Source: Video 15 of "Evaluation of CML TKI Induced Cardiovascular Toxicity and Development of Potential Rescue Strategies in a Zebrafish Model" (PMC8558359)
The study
The authors treat zebrafish embryos with tyrosine kinase inhibitors used or being developed for chronic myeloid leukaemia, alone or together with common anti-hypertensive drugs, and examine body form, blood vessels and circulation. Embryos, with the chorion removed, are in drug from 2 to 4 days post fertilization (dpf) and examined at 4 dpf. The line used is Tg(kdrl:EGFP), with GFP in endothelial cells.

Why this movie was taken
It looks at live circulation in embryos given the kinase inhibitor HQP1351 (1 µM) with or without a second drug. The view is transmitted light on a stereo zoom microscope, with no fluorescence shown; colours are natural and report no marker. It appears to be several clips joined in sequence, each with its treatment printed at the top: the first is HQP1351 alone, the last HQP1351 plus metolazone (30 µM, a diuretic). The labels between were not checked. No clock or scale bar is visible; frame interval and scale are not stated.

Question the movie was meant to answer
Is blood movement visible in the trunk under each labelled treatment, and does it differ between treatments?

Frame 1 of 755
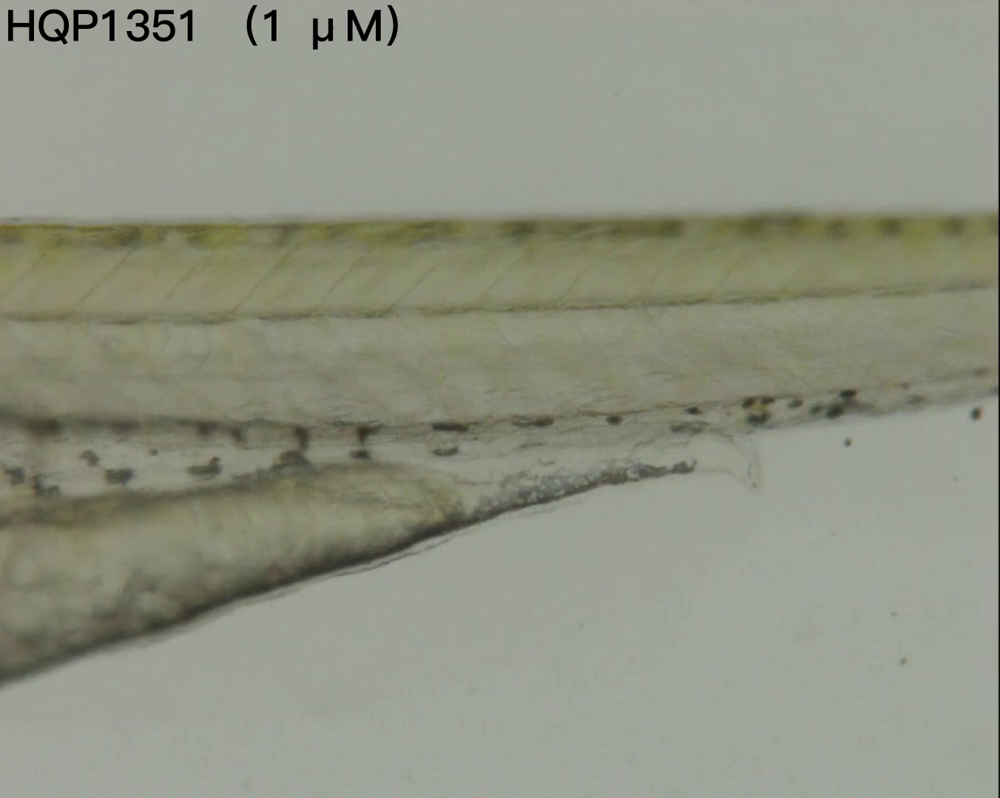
This is the trunk and proximal tail of a 4 dpf zebrafish in side view, head end toward the swollen yolk region and tail beyond the vent. Oblique boundaries divide the dorsal muscle into somites. The axial vessels should run just beneath the muscle and notochord: normally the heart drives red cells tailward in the dorsal aorta, through intersegmental vessels between somites, and back through the caudal and posterior cardinal veins. Without GFP visible, drifting blood cells are the readout of flow.

HQP1351 inhibits BCR-ABL, and related multi-kinase inhibitors also hit VEGF receptors and other kinases that vessels and heart depend on. The clips ask whether blood still moves under this drug, and whether a partner drug changes that.

The embryo has an intact, straight axis and ordered somites, so gross trunk patterning was preserved. Below the muscle, however, a clear space separates the trunk from the yolk and gut, with melanophores scattered through it and some spanning its upper part; fluid accumulation (oedema) is a plausible reading. The yolk mass also looks deep, perhaps from slow yolk use. No dense red column marks the axial vessels, which would fit sparse blood, but one still frame cannot show whether cells are moving.

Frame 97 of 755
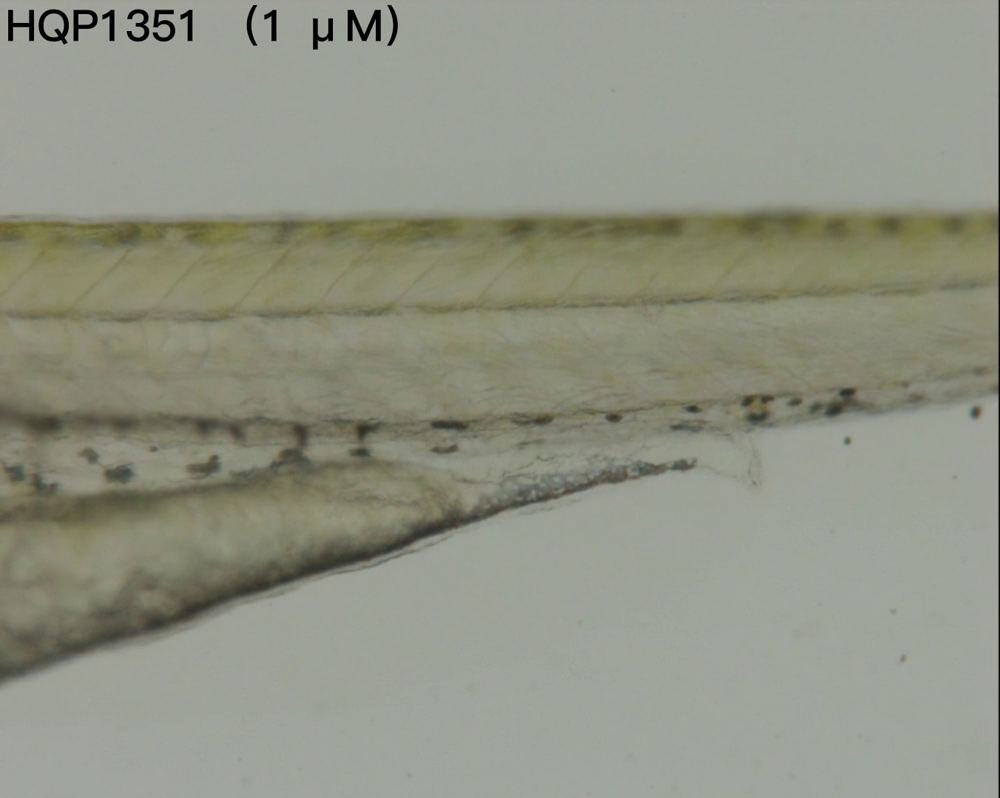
The embryo moves no detectable blood through this stretch of trunk and proximal tail under HQP1351 alone. Followed closely through the interval, the band beneath the notochord, where the dorsal aorta and cardinal vein should run, changes no more than the neighbouring muscle, and nothing travels along it tailward or back toward the heart. In untreated 4 dpf larvae, streaming red cells make these vessels change constantly. Circulation here is therefore absent or nearly so, although a few single cells out of focus could still be missed.

Lack of movement does not by itself identify the cause. The heart may be pumping weakly, the vessels may be narrowed or incomplete, or few red cells may be circulating; inhibited kinase signalling could contribute to any of these. The somites show no twitching, so muscle contraction is not masking flow, and the body only drifts slowly by a small fraction of its depth. The melanophores and fluid-like space keep their arrangement, as expected if the suspected oedema had built up over the long drug exposure.

The one clear local movement is in the gut: a fold of its wall just ahead of the vent shifts slowly toward the belly between about frames 35 and 75. The gut is probably contracting or relaxing, so this tissue stays active although no blood is seen to reach it.

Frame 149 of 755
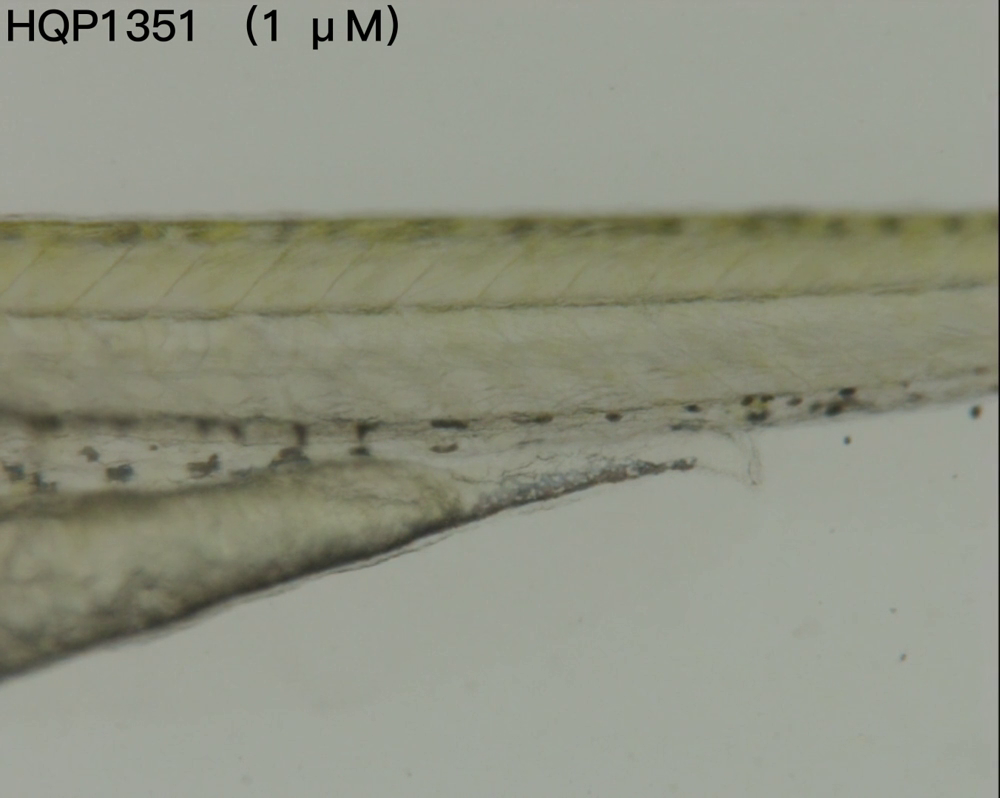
The embryo still moves no detectable blood under HQP1351 alone through the end of this run. Along the ventral edge of the muscle, where the aorta and cardinal vein should lie, no cell or clump changes position from one moment to the next, and no intersegmental vessel shows passing cells. The dark spots there keep their places and shapes, which identifies them as melanophores rather than circulating cells. The gut fold ahead of the vent has almost stopped shifting.

The longer run without traffic makes a brief pause in flow unlikely and favours a sustained deficit, though single cells could still escape in this soft focus. The trunk and yolk margin show no rhythmic displacement. That is weak evidence about the heart, which lies out of view: it could be beating while few red cells reach the trunk. In other work, the related inhibitor ponatinib slowed and then stopped blood flow in zebrafish as the dose rose, with weakened pumping and without clots (PMC9570146). Weak pumping is therefore a reasonable guess here, but vessel obstruction and red-cell loss remain unresolved.

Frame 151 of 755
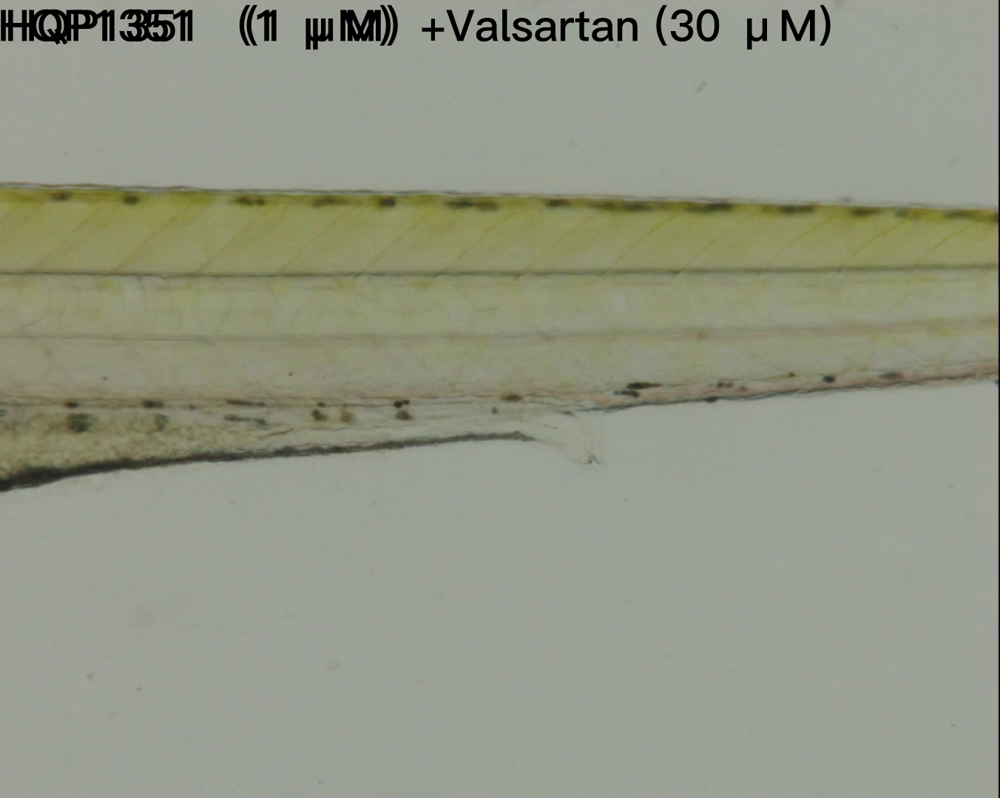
This is a different embryo, now given HQP1351 plus valsartan, an angiotensin II type 1 receptor blocker, so the abrupt change is between animals and not a recovery. This embryo probably carries more red cells in its axial vessels. A faint haemoglobin tint follows the lower edge of the notochord, where the dorsal aorta runs, and a stronger one follows the ventral trunk and tail, where the posterior cardinal and caudal veins lie. The HQP1351-alone embryo had no such continuous tint, although its softer focus could have hidden a weak one.

The yolk extension is slimmer and the clear space above it much narrower, which suggests less fluid accumulation and more yolk use. Both would fit better circulation, possibly because valsartan eases the vascular or cardiac load, but variation between embryos could explain them too. Blood-filled vessels can also hold stagnant cells, so flow needs movement in the coming frames.

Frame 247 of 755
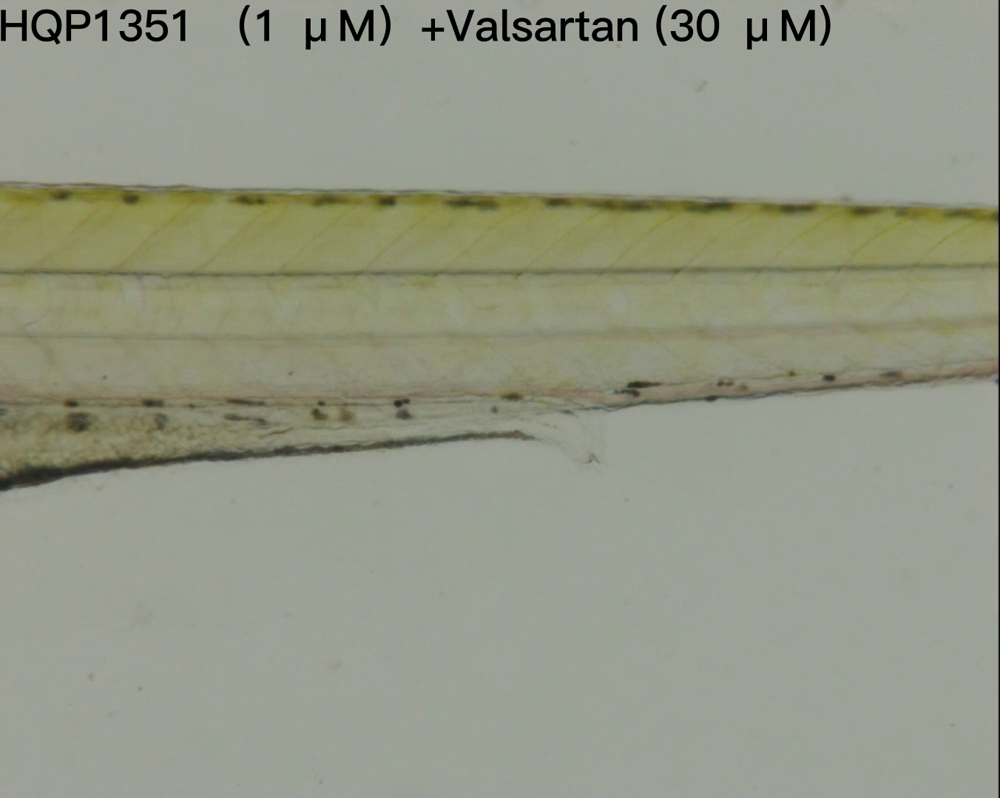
The embryo given HQP1351 plus valsartan is circulating blood: red cells stream through its main vessels throughout this interval. In the vein along the ventral tail and trunk, dark and pale patches of red cells travel steadily toward the heart. They take roughly 30 frames to pass one somite length in the tail and about 10 in the trunk. Beneath the notochord, fainter patches move the opposite way, tailward, as expected of the dorsal aorta; they are clearest toward the tail. Opposite movement in two parallel vessels identifies artery and vein and rules out drift of the whole animal.

Smaller vessels carry cells too. Several intersegmental vessels flicker along their length as cells pass between the aorta, the vein and the dorsal muscle, and fine vessels beside the gut do the same. The heart must therefore be driving a closed circuit that reaches small branches.

The HQP1351-alone embryo showed none of this. A protective effect of valsartan fits, but with one animal each it remains a guess; embryos may also differ in how strongly the inhibitor affects them. The somites, melanophores and narrow space above the yolk extension hold still, so muscle twitching does not account for the movement.

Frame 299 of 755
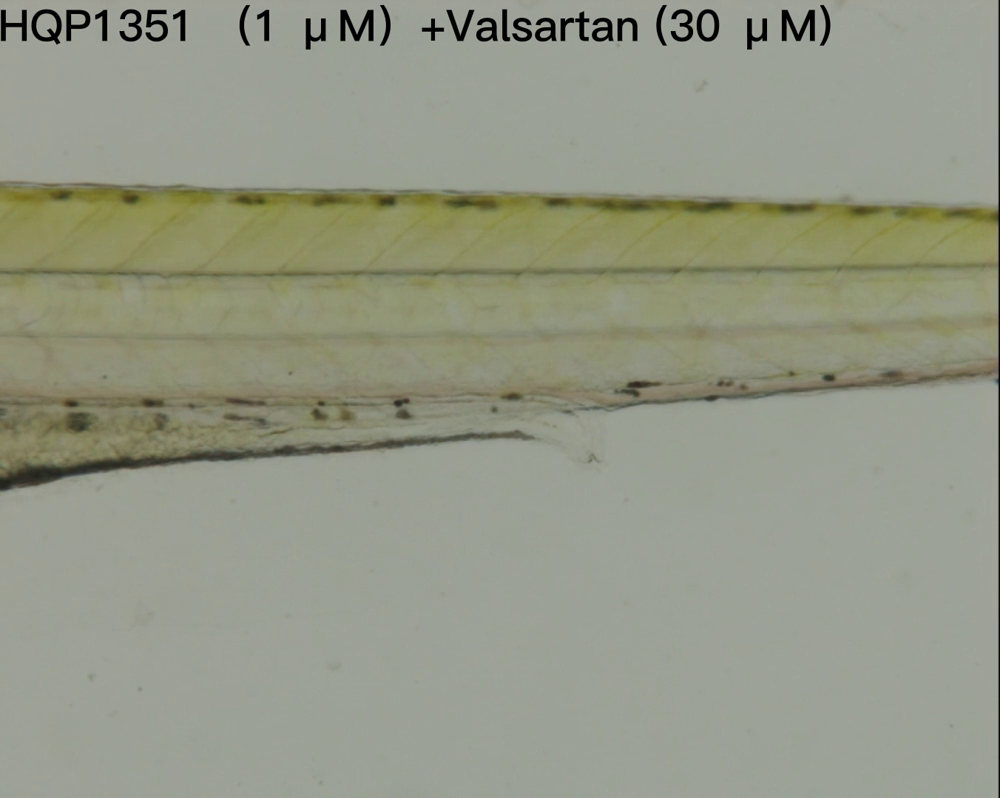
The embryo given HQP1351 plus valsartan keeps its circulation running without interruption to the end of this run. Red-cell patches still pass toward the heart along the tail and trunk vein and tailward along the aorta, and intersegmental vessels and fine vessels beside the gut still flicker with passing cells. The amount of traffic is about the same as before, so flow is sustained.

The ventral tint stays even although the cells making it are moving. Inflow and outflow must therefore be nearly balanced, because a vein that was filling or draining would darken or pale. The tint's strength still says little about how hard the heart pumps: a wide vein holds many slow cells, and at this age the caudal haematopoietic tissue around the tail vein may add erythroid cells of its own.

This animal thus has both red cells and flow, which the HQP1351-alone embryo lacked. Whether valsartan is the reason cannot be told from one embryo.

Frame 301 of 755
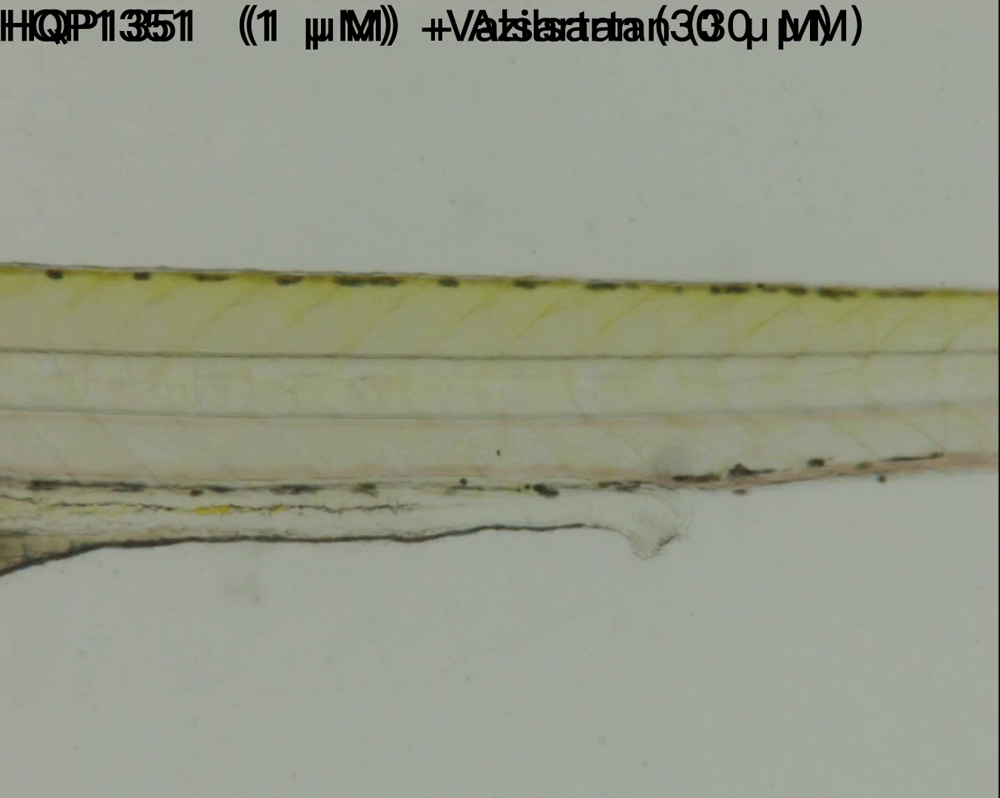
This is a third embryo, now given HQP1351 plus azilsartan, another angiotensin II type 1 receptor blocker, so the differences are between animals and not a response in progress. It too has red cells in its axial vessels: a faint haemoglobin tint lies under the notochord, where the dorsal aorta runs, and a stronger one follows the ventral trunk and tail, where the main veins lie. Finding this with two drugs of the same class fits a shared benefit over HQP1351 alone, but with one animal each it is only suggestive.

This embryo has used more yolk: granular yolk remains only at the head-end edge, and the gut lumen shows as a folded line running toward the vent. Yellow material along it is probably bile-stained content, though pigment cells are possible. The clear space around the gut could be mild oedema or room left by shrinking yolk. Flow cannot be judged yet.

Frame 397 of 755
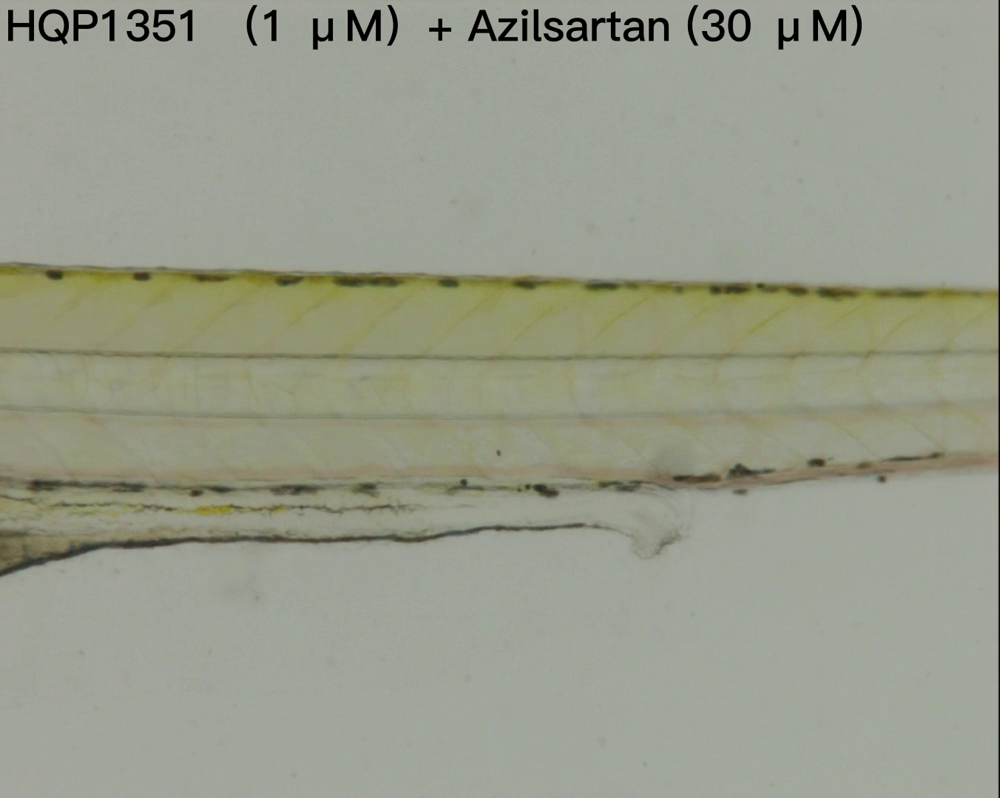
The embryo given HQP1351 plus azilsartan is circulating blood: red cells stream toward the heart along its whole ventral vein during this interval. Patches of cells travel slowly in the tail, taking roughly 45 frames to pass one somite length, and speed up ahead of the vent to about 12 frames per somite length. The vein's tint stays constant because cells leaving are replaced by others.

The arterial side is much harder to see. Beneath the notochord there is only a faint tailward movement, detectable toward the tail, and the aorta there changes barely more than nearby muscle. The returning venous stream still requires arterial inflow, so the aorta is probably carrying cells too fast, too sparse or too far out of focus to follow. Intersegmental traffic is likewise faint and cannot be followed confidently.

The lone dark spot over the ventral muscle never moves, so it is probably pigment. The oblique lines between somites also stay fixed and are probably myosepta with yellow pigment. The gut folds and yellow content hold position, and the clear space around the gut does not change, giving no sign of fluid building up or draining. Circulation is present here, unlike in the HQP1351-alone embryo; whether azilsartan preserved it is a guess from one animal.

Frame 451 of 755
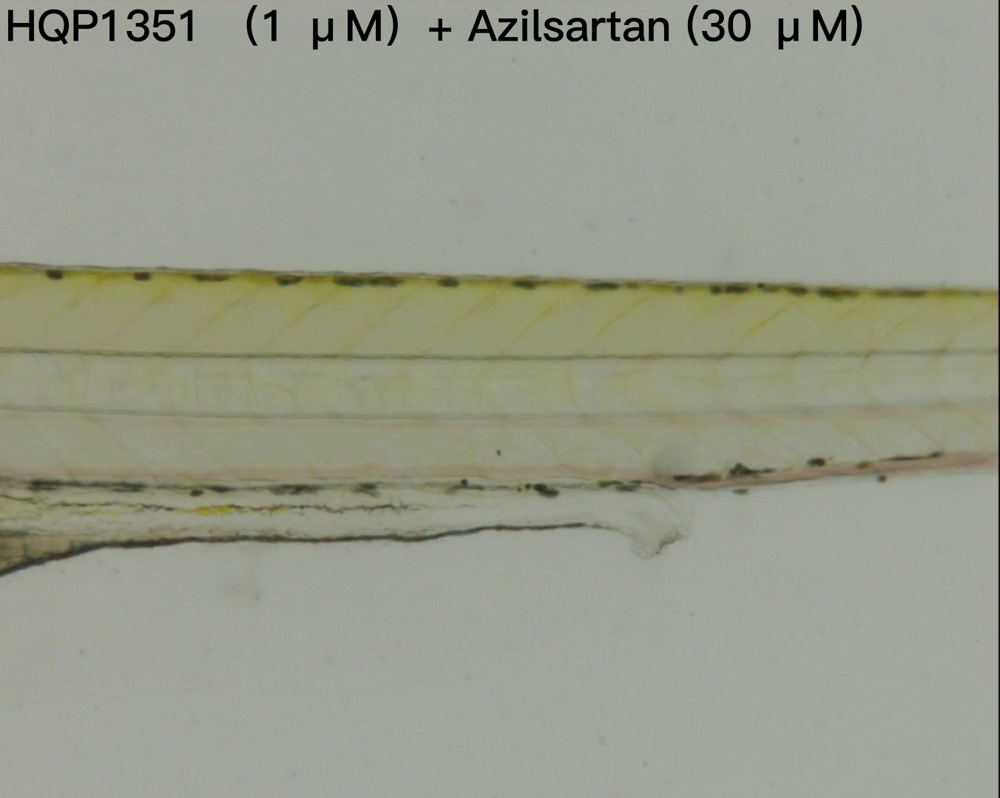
The embryo given HQP1351 plus azilsartan continues to circulate blood to the end of this run. Red-cell patches keep moving toward the heart from the tail vein, past the vent and along the posterior cardinal vein, with no break or local build-up, so nothing blocks this route. The amount of venous traffic matches the earlier part of the clip.

The cells move faster in the trunk vein than in the tail vein. The caudal vein may be broader there, or tributaries may add blood on the way forward; both are guesses, since the vein's cross-section is not visible. Along the aorta the tailward movement stays faint, and intersegmental vessels still cannot be followed reliably, so arterial flow is inferred mainly from the venous return it must feed.

The gut holds its shape and the vent shifts only very slightly, so gut contraction does not account for the moving patches. With two partner drugs of the same class both accompanied by flow, a shared benefit over HQP1351 alone is plausible, but one embryo per treatment cannot establish it.

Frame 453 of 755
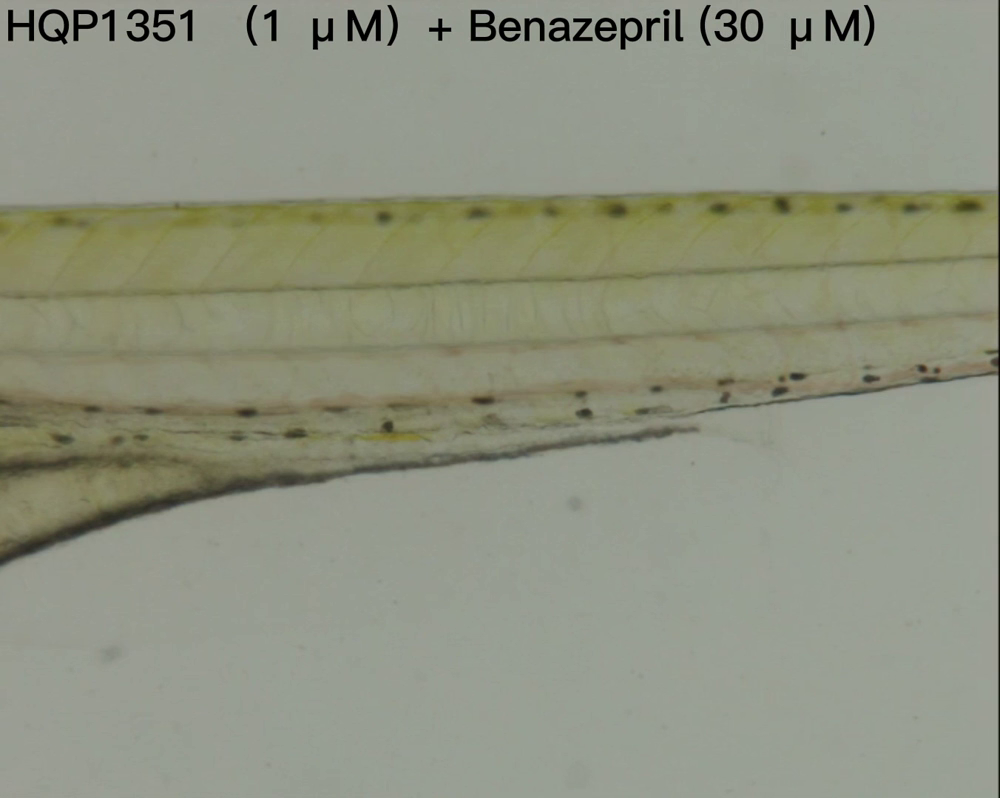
This is a fourth embryo, now given HQP1351 plus benazepril, so its differences from the azilsartan embryo are between animals. Benazepril inhibits angiotensin-converting enzyme once esterases have made it active. It therefore lowers angiotensin II production, upstream of the receptor that the two sartans block, and also slows bradykinin breakdown, which can favour vessel dilation.

This embryo also has red cells in its axial vessels. A faint, slightly uneven haemoglobin tint marks the dorsal aorta below the notochord, and a stronger one follows the main veins of the ventral trunk and past the vent. A third drug on the angiotensin pathway with this pattern fits a shared benefit over HQP1351 alone, but one animal per treatment leaves that a guess.

Yolk remains in a tapering wedge at the head end, and the gut lies closer to the ventral body wall than with azilsartan, giving little sign of oedema. Whether the blood moves cannot be judged yet.

